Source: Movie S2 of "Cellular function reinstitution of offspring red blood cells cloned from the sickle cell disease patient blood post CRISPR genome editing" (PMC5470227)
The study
The authors isolate CD34+ hematopoietic stem/progenitor cells from patient blood, treat them with CRISPR/Cas9 targeting the HbS gene, clone erythroid progenitors from single colonies, differentiate them in vitro into red blood cells (RBCs), and examine their genes, hemoglobin and behaviour under hypoxia.

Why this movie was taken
It is the internal control. The human RBCs were differentiated in vitro from cloned erythroid progenitors of the same patient that did not undergo editing (HbS/HbS; HbS protein only). Cells were mixed with sodium metabisulfite to create hypoxia and sealed under a cover slip. Single panel, microscope view, no fluorescent marker described. Recorded at 1-min intervals for 30 min; each picture is held for about 2 s, so many consecutive frames are repeats. No clock or scale bar; scale not given. In vitro differentiated preparations can contain both nucleated and non-nucleated RBCs.

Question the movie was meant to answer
Does the shape of unedited patient-derived RBCs change during hypoxia, and if so, how, when and in which cells?

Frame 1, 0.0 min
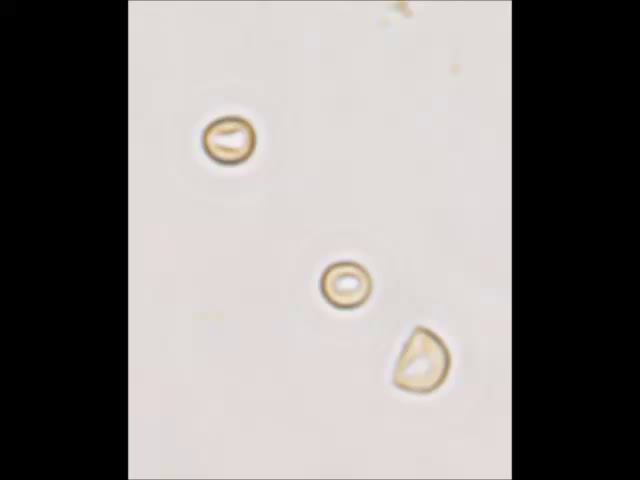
These three cells are patient-derived red cells that carry only HbS, and each is essentially a flexible membrane and spectrin skeleton wrapped around concentrated hemoglobin. Oxygenated HbS stays dissolved, so the skeleton sets the shape, and the dimpled disc has membrane to spare for bending. When HbS gives up its oxygen, the valine at β6 can dock into a hydrophobic pocket on a neighbouring tetramer. From other work, fibers then nucleate after a delay that depends steeply on hemoglobin concentration and grow into stiff bundles that push the membrane out of shape. Metabisulfite consumes the oxygen under the sealed cover slip, so the movie tests whether and when each cell reaches that point.

At the start, two cells still have smooth, rounded outlines, with hemoglobin absorbing light in a thick rim around a thin, pale center, so no fiber bundle is visibly distorting their edges. One has an oval dimple and the other a wide, slot-like one, as in a cup-shaped cell. Their neighbour is already a half-moon with one straight side and two corners; it may be folded, or may hold early polymer, and a single frame cannot decide. None shows an obvious nucleus, so all three look like enucleated cells.

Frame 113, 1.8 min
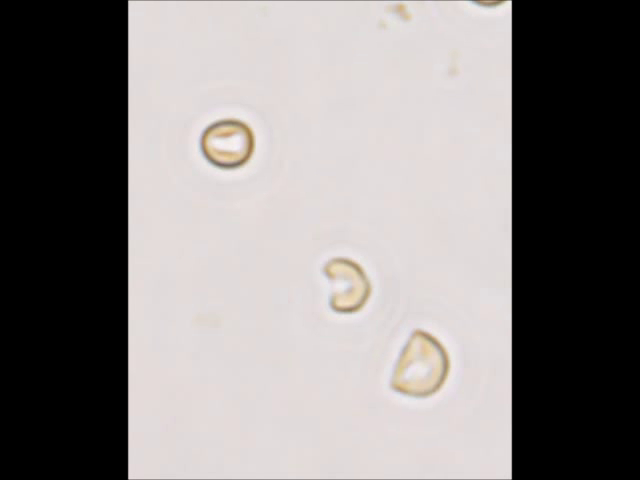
The smaller dimpled cell has sickled: between two successive pictures, taken one minute apart, it goes from a smooth ring to an open crescent. The side away from the half-moon cell has caved in, leaving a notch that runs into the former dimple between two blunt horns, while the opposite edge has become angular. The hemoglobin now lies in a curved band, probably because HbS fibers aligned along that arc and drew the cell contents and membrane with them. Folding or tilting could also open a ring, but the new corner favors stiff polymer pushing from inside.

So abrupt a change fits fast fiber growth once nuclei form; other cultured HbS cells in metabisulfite change shape within seconds of starting (PMC3832362). Only one picture comes before it, so the length of any quiet delay is not shown. The cup-shaped cell keeps its smooth outline under the same cover slip, so the cells are not reaching threshold together; differences in hemoglobin concentration or local oxygen could explain that. The half-moon barely changes, leaving its cause unresolved. A fourth cell shows only its edge at the border of the view, too little to judge its shape.

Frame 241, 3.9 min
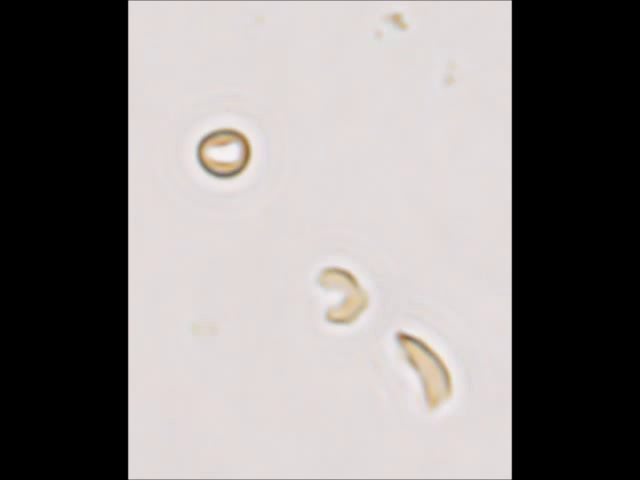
The half-moon cell has now sickled too, in the very next recorded minute after its neighbour, so both cells crossed the threshold within about two minutes of the start. Between two successive pictures it changes from a broad cell with a pale center into a narrow, curved blade with a sharp tip, then holds that form. Turning on edge could explain the narrowing and the lost pale center, but the blade is also nearly a fifth longer than the cell was in any direction before. That favors HbS fibers growing along one axis, stretching the membrane lengthwise while the sides collapse inward. Whatever made its earlier straight side, most of its distortion came in this step.

The first crescent opens its notch further and its outer corner sharpens, then both nearly stop changing. Its two arms now meet at an angle, so two fiber domains may join there rather than one curved bundle as I suggested. Holding these shapes fits a stiffened, gel-like interior. The cup-shaped cell still keeps its smooth rim, although its hollow grows slightly taller, so it has either not nucleated or holds too little polymer to deform it. The fourth cell has left the view.

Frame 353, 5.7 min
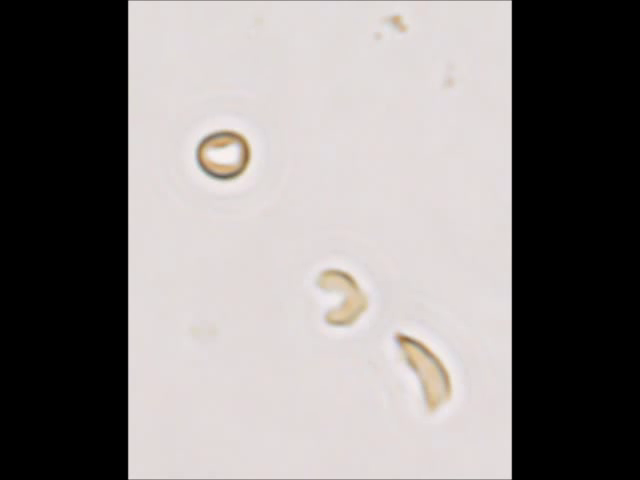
Both sickled cells keep their shapes almost unchanged, so deformation has reached a plateau. The crescent retains its angled arms and open notch, and the blade keeps its sharp tip and curve. Neither relaxes toward a disc, as expected if oxygen stays low and the HbS fibers persist. Fibers may still be thickening or aligning inside without moving the membrane, which an unlabelled view could not show.

The cup-shaped cell still has a smooth, rounded rim and its pale slot, with only slight changes that do not amount to sickling. Its lag behind its neighbours is now several minutes long. It looks darker than they do, but that could reflect a thicker cell or refraction at its edge, so darkness says little about its hemoglobin concentration. It may still be in the delay before nucleation, or hold scattered short fibers too disordered to push out its membrane.

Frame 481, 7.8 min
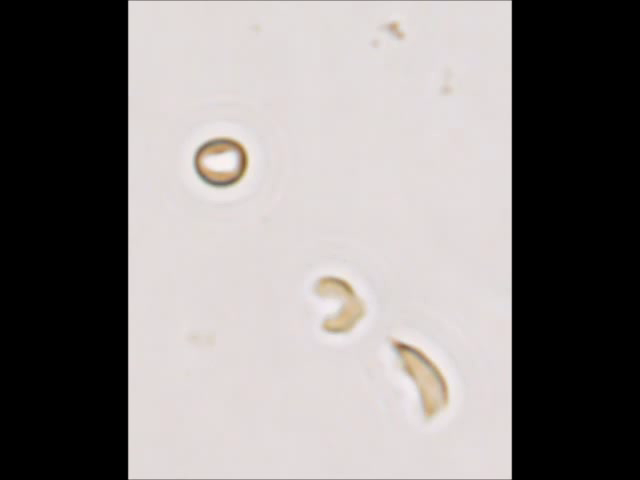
The two sickled cells stay locked in overall shape, and the cup-shaped cell still has not sickled. The crescent keeps its angled arms and open notch, so whatever polymer holds them apart has neither melted nor visibly reorganized. The blade's tip is still changing: over these three recorded minutes it draws out, and in the newest picture a faint, thin extension reaches beyond it toward the crescent. That would fit fibers still adding HbS at their ends and pushing a thin spike of membrane ahead of them, though a small focus shift could also reveal one already there.

The cup-shaped cell keeps its smooth rim, about seven minutes after its first neighbour collapsed. Its hollow has grown gradually taller and more wedge-shaped since the start, and its hemoglobin-rich rim keeps darkening. The sickled cells and nearby debris darken too, so a focus or optical change may explain much of this. All three cells shift together with the surrounding particles, so that movement is drift and not cell activity. The lasting split suggests a real difference between cells sharing the same HbS-only genotype, probably in hemoglobin concentration or cell volume, though slower local oxygen loss remains possible.

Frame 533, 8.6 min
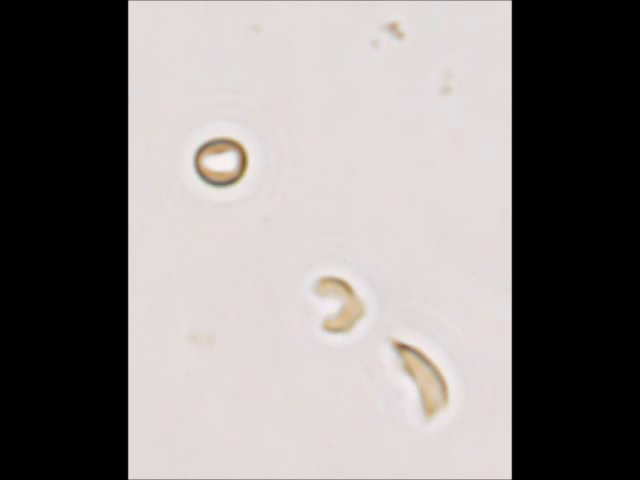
None of the three cells changes here, because these pictures all hold one recorded exposure. The crescent keeps its angled arms and open notch, the blade its curve, sharp tip and faint extension, and the cup-shaped cell its smooth rim and wedge-like hollow. The stretch therefore adds no weight to the plateau and cannot show whether the HbS fibers have stopped growing.

For the same reason it neither supports nor weakens the idea that fibers are drawing out the blade's tip. The cup-shaped cell's resistance likewise remains unexplained: it may still be in the delay before nucleation, or hold polymer that does not deform its membrane.

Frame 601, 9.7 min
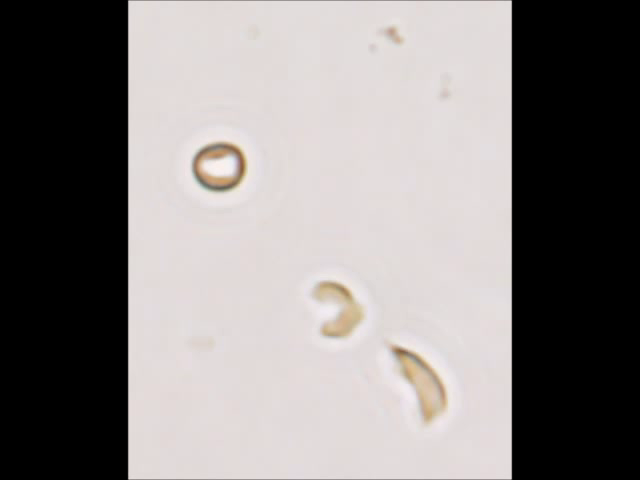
The blade's faint tip extension becomes clearer over two newly recorded pictures, reaching beyond the sharp tip toward the crescent. That strengthens the idea of a fiber bundle pushing out a narrow membrane spike, and in other cultured HbS cells under metabisulfite some sickled cells do show fibers protruding from the membrane (PMC3832362). A small focus shift could still account for part of the gain.

The cup-shaped cell keeps its intact outline. Its tall, wedge-shaped hollow came from gradual widening over the earlier minutes and scarcely changes now, while the lips on either side darken a little further. A cell tilting slightly, a flexible membrane reshaping around the hollow, or a slow focus change would explain that slow drift; early HbS polymer stiffening part of the rim is possible, but with no corner or spike at the edge there is little to support it. The crescent keeps its angled arms, perhaps with a slightly narrower bridge between them, which would suit two fiber domains joined at a weak point. Neither sickled cell shows any recovery.

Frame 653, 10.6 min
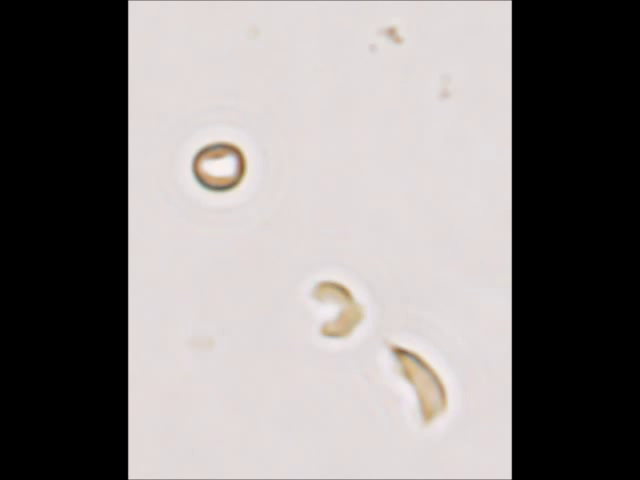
The three HbS-only cells cannot be seen to change here, because these pictures repeat one recorded exposure. The cup-shaped cell keeps its wedge-shaped hollow and smooth rim, the blade its faint extension, and the crescent its angled arms and narrow bridge.

A growing fiber domain deformed each neighbour within one recorded minute, but a held picture cannot test whether the same is starting in the cup-shaped cell, nor whether fibers are still growing inside the two sickled ones.

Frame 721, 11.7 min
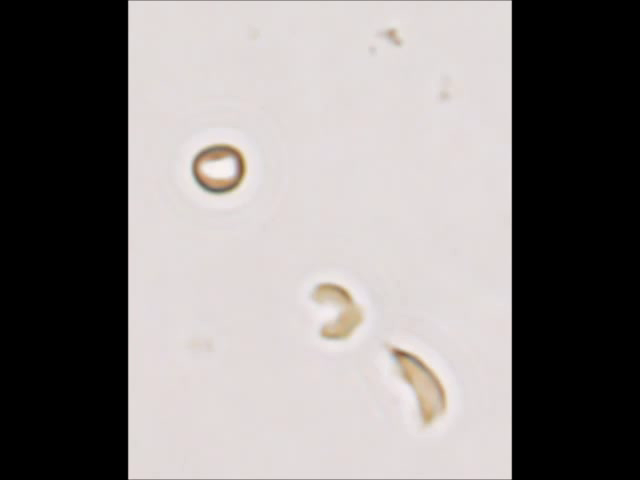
All three cells hold their shapes, and this time the stillness carries some weight, because two newly recorded pictures fall in the interval and cells and particles shift together by a small step early in it. The crescent keeps its angled arms and narrow bridge, and the blade its curve and sharp tip, as expected if HbS stays deoxygenated and polymer keeps both interiors stiff. The blade's faint extension persists without clearly lengthening, so it looks like a lasting feature, but whether fibers support it remains a guess.

The cup-shaped cell keeps its smooth rim and wedge-shaped hollow, nearly eleven minutes after its first neighbour sickled. If HbS fibers were growing there as they probably did in its neighbours, a minute should have been enough to distort the edge. It has probably not nucleated, though short, disordered polymer that leaves the outline intact would look the same.

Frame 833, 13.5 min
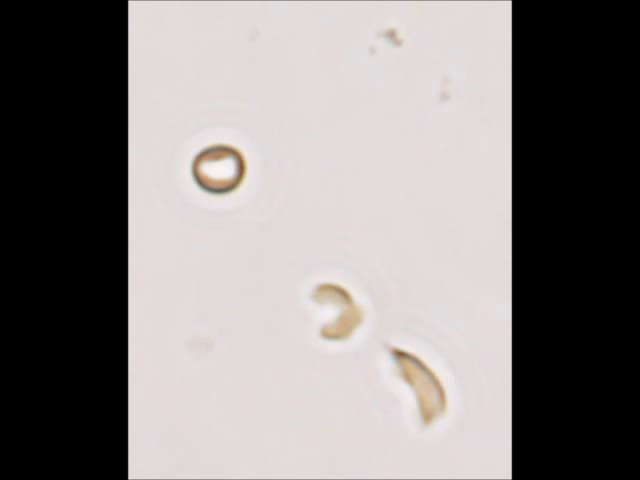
The HbS-only cells remain split into two sickled and one unsickled, with no clear shape change in any of them. The crescent keeps its angled arms and bridge and the blade its curved body and faint tip extension, so neither shows the rounding expected if their fibers were melting. At least one new recorded picture falls in this interval, because the cells and nearby particles change slightly in sharpness together; the tiny differences at the crescent's horn and in the cup-shaped cell's hollow are no larger than that focus change could produce.

The cup-shaped cell has now kept a smooth rim for about twelve minutes after its first neighbour sickled. Fetal hemoglobin is known to delay polymerization, but these cells are reported to contain only HbS, making it a less likely explanation. A more dilute interior remains my preferred guess, since a modest drop in HbS concentration can greatly lengthen the nucleation delay; this view cannot measure it.

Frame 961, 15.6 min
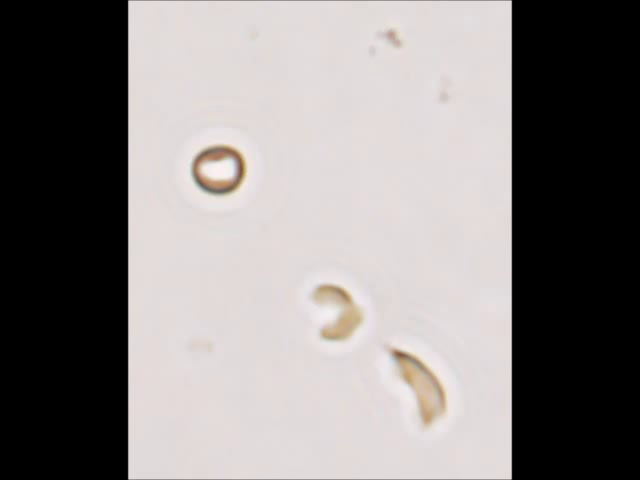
No cell visibly crosses into or out of sickling over these two minutes. The crescent keeps its angled arms and the blade its curve and faint tip extension, with no rounding to suggest that HbS fibers are melting. Three newly recorded pictures fall in this interval, so the stillness is not just one held picture.

The cup-shaped cell keeps its smooth rim. The slightly squarer look of its hollow is no larger than a small focus or tilt change could produce. It has now outlasted its first neighbour by nearly fifteen minutes. I earlier took this split as a sign of a real difference between the cells, but chance deserves a place too: other work shows that the first HbS nucleus forms at random, so within a volume as small as a red cell, even similar cells can wait for very different times. One unsickled cell cannot separate chance from a more dilute interior.

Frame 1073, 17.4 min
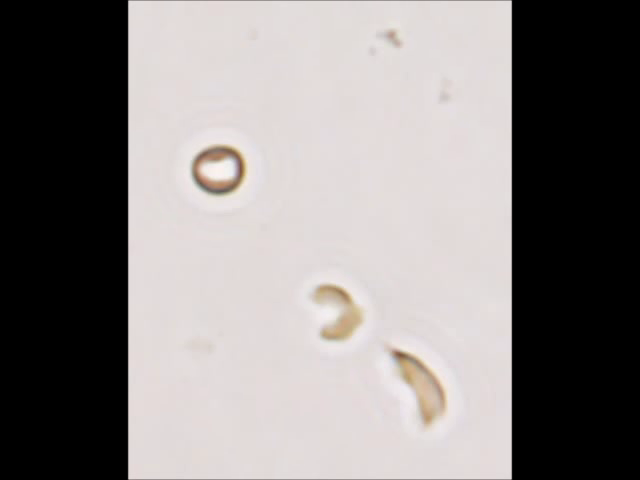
The HbS-only cells again hold their shapes: the crescent keeps its angled arms, the blade its curve and faint tip extension, and the cup-shaped cell its smooth rim and squarish hollow. One newly recorded picture falls in the interval, and the small differences in the hollow and rim are no larger than those between other stable pictures, so nothing here indicates a new fiber domain pushing on the membrane.

I earlier left open that slower local oxygen loss protects the cup-shaped cell, but that now looks unlikely. It lies only a few cell widths from its sickled neighbours, and dissolved oxygen crosses such distances in about a second or so, whereas this cell has lagged by about sixteen minutes. Because its neighbours show no recovery, oxygen has probably stayed low for all three. That leaves a more dilute interior, a chance delay in forming the first HbS nucleus, or polymer too disordered to deform the rim, and this view cannot separate them.

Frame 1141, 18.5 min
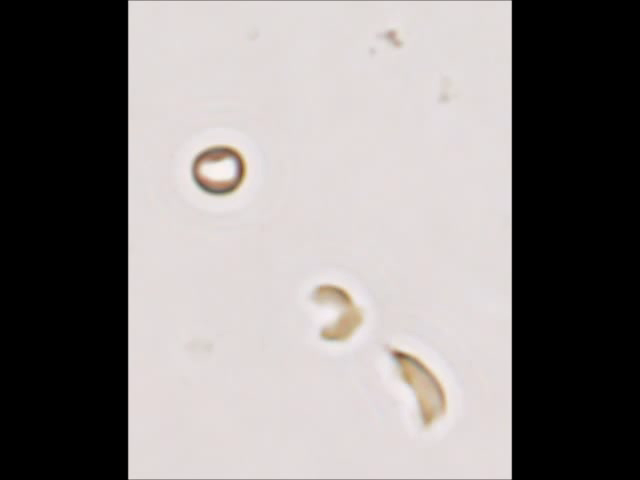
The three HbS-only cells stay as they were: the crescent and the blade remain sickled, and the cup-shaped cell remains smooth-rimmed. The crescent's arms, bridge and notch and the blade's curve and faint tip extension are unchanged, so neither cell shows the relaxation expected if enough HbS polymer had melted to free the membrane. One lip of the cup-shaped cell's hollow runs at a slant, but it has done so since the start, and no corner or spike has formed at the edge.

Two newly recorded pictures fall in this interval, so it adds modestly to the plateau. The cup-shaped cell has now gone more than seventeen minutes beyond its first neighbour's collapse without visible sickling. That again shows that an HbS-only genotype does not fix when a cell deforms, but it does not help choose between a dilute interior, a chance nucleation delay and non-deforming polymer.

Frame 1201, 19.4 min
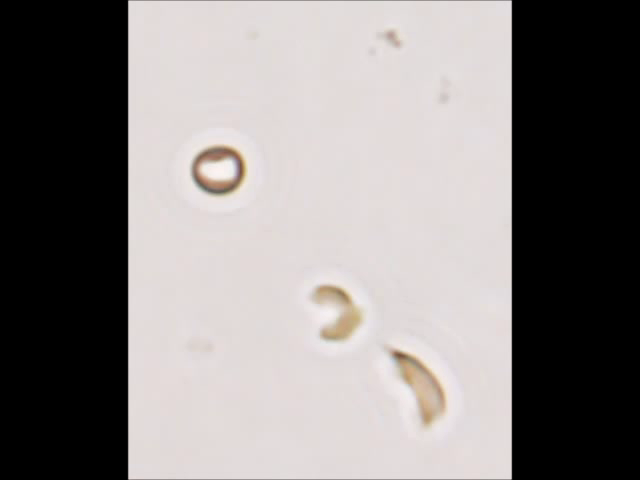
None of the three HbS-only cells changes shape over this minute. The crescent keeps its angled arms and open notch and the blade keeps its curve and faint tip extension, so the polymer presumably holding them shows no sign of melting. The interval includes one newly recorded picture, and the slightly crisper tip of the blade is no larger than a focus change could produce.

The slanted lip of the cup-shaped cell's hollow persists, as it has since the start, so it is probably a real contour of the cell. It still does not progress to a corner or spike. A slight tilt or a settled fold in a flexible rim would explain a contour that stays put, whereas a growing fiber domain would be expected to carry it further, although a little short, disordered polymer cannot be excluded.

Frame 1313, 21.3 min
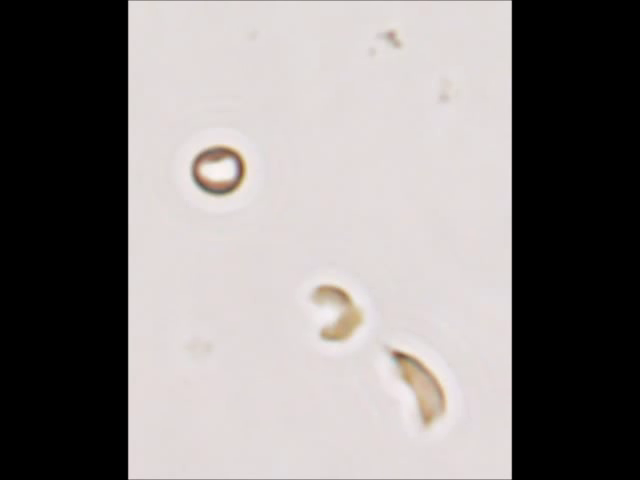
The three HbS-only cells hold their shapes, with one newly recorded picture in the interval. The crescent keeps its angled arms and open notch, and the blade its curve and faint tip extension, so whatever polymer stiffens them still shows no sign of melting.

The cup-shaped cell keeps its smooth rim, now more than twenty minutes after its first neighbour sickled. The slanted lip of its hollow also persists, which fits a settled fold or tilt better than a growing fiber domain. If its interior is more dilute, cell age is one possible source: red cells made in culture are often still reticulocytes, which lose volume and gain hemoglobin concentration as they mature (PMC3428333). That is a guess, because nothing visible here reports this cell's age, volume or hemoglobin concentration, and a chance nucleation delay would look the same.

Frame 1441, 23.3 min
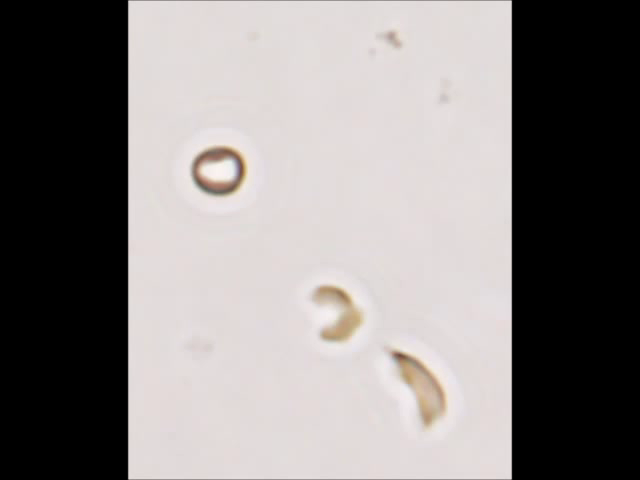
The two sickled HbS-only cells remain locked in shape, and the cup-shaped cell still has not sickled. Three newly recorded pictures fall in this interval. The crescent keeps its angled arms and open notch, and the blade its curve and faint tip extension, so neither shows the relaxation expected if its presumed HbS polymer were melting.

In the cup-shaped cell, the slanted lip and the tapering hollow differ between pictures by less than the view resolves, so no reshaping of the membrane is shown. What does continue is slow darkening of the rim, which the two sickled cells share. Because it appears in cells with and without visible sickling, and was matched by debris earlier, it does not by itself report polymer, loss of oxygen or concentrating hemoglobin. The outer rim stays round and gains no corner or spike about twenty-two minutes after the first neighbour collapsed, so this cell still shows no sign of the rapid fiber growth that probably reshaped the others.

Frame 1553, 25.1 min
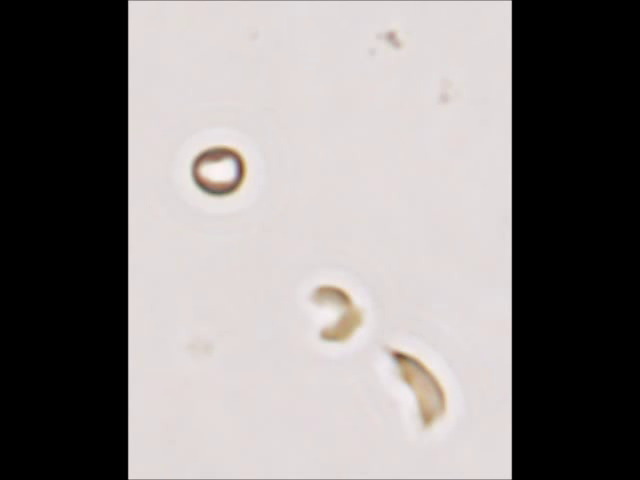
The two sickled HbS-only cells stay locked in shape, and the cup-shaped cell still resists sickling, about twenty-four minutes after its first neighbour collapsed. The crescent keeps its angled arms and open notch, and the blade its curve and faint tip extension, so the polymer that presumably stiffens them shows no sign of melting.

In the cup-shaped cell, the lip keeps its slightly uneven, slanted edge and the outer rim stays round. The one newly recorded picture in this interval shows no difference larger than those between other stable pictures, so it gives no evidence that the lip is moving, or that a fiber domain is pushing on it. A flexible rim that has settled and a rim lightly stiffened by short polymer would both look like this.

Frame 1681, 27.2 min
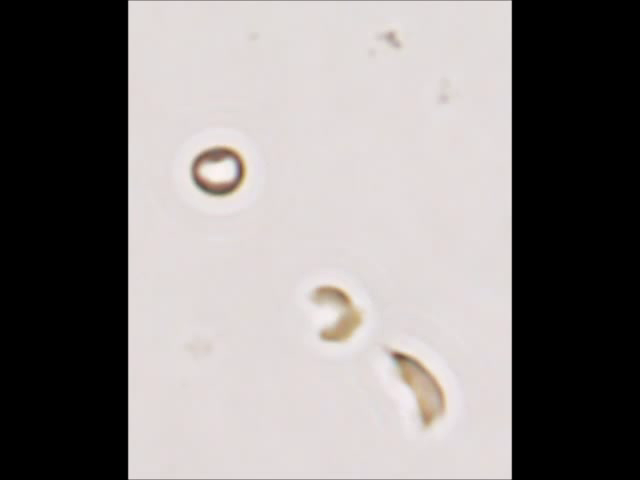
None of the three HbS-only cells changes its sickling state across three newly recorded pictures. The crescent keeps its angled arms and open notch, and the blade its curve and faint tip extension, so the polymer presumably stiffening them shows no sign of melting while the cells remain under the sealed cover slip.

The cup-shaped cell keeps its round rim about twenty-six minutes after its first neighbour collapsed. The small unevenness of its lip is still there, and its variation is too small to show whether the membrane is moving at all. The firmer evidence is the unbroken rim: no fiber bundle has visibly pushed it out, although short or disordered polymer could still be present inside.

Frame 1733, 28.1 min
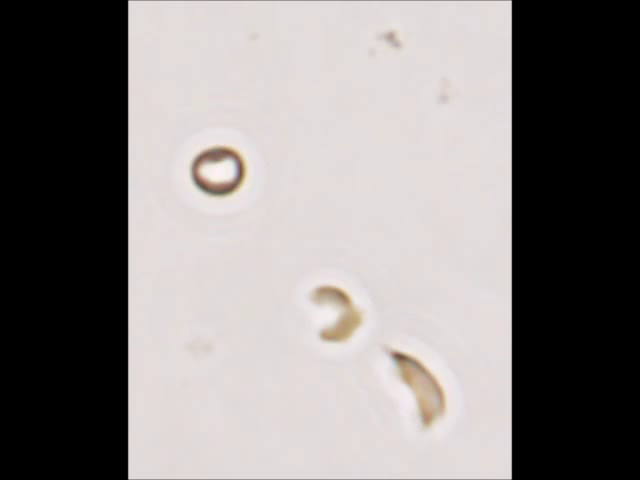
The three HbS-only cells cannot be seen to change here, because these pictures repeat one recorded exposure, which adds nothing to the plateau. The crescent keeps its angled arms and open notch, and the blade its curve and faint tip extension. The cup-shaped cell keeps its round rim and uneven lip, about twenty-seven minutes after its first neighbour collapsed.

I have read the held shapes as a sign that HbS polymer persists, but they do not prove it alone. Other work shows that a membrane skeleton held in a sickled form can become fixed there, mostly after long or repeated sickling, so half an hour makes persisting polymer the likelier cause. Only returning oxygen and watching for rounding would separate the two, and nothing here shows that test.

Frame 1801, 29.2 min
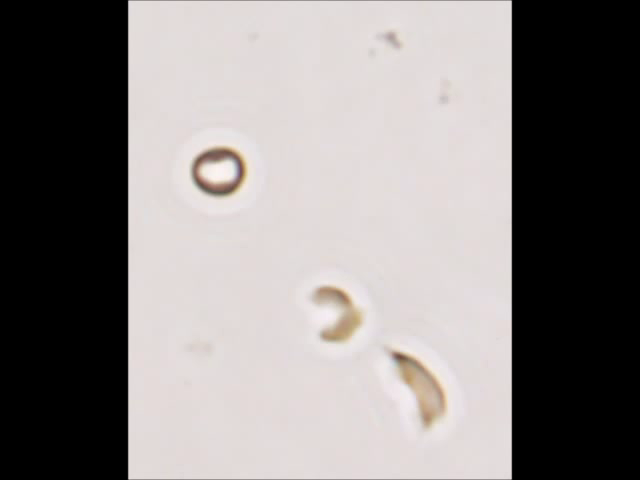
The HbS-only cells end near the half-hour mark as they have been since about two minutes: two sickled, one not. The crescent keeps its angled arms and open notch and the blade its curve and faint tip extension, while the cup-shaped cell keeps its round rim about twenty-eight minutes after its first neighbour collapsed. The lip of its hollow shows no change beyond the small differences between stable pictures.

For the two cells that sickled, nearly all visible reshaping fell within the first two recorded minutes, with only the blade's tip drawing out for several minutes more. That fits rapid HbS fiber growth followed by a stiff, gel-like state. Metabisulfite was mixed in before recording began, so the lags I have given compare one cell with another and are not true nucleation delays; the half-moon may already have begun polymerizing. The holdout shows that sickling is not uniform among these unedited cells, but three cells cannot say how common such resistance is.

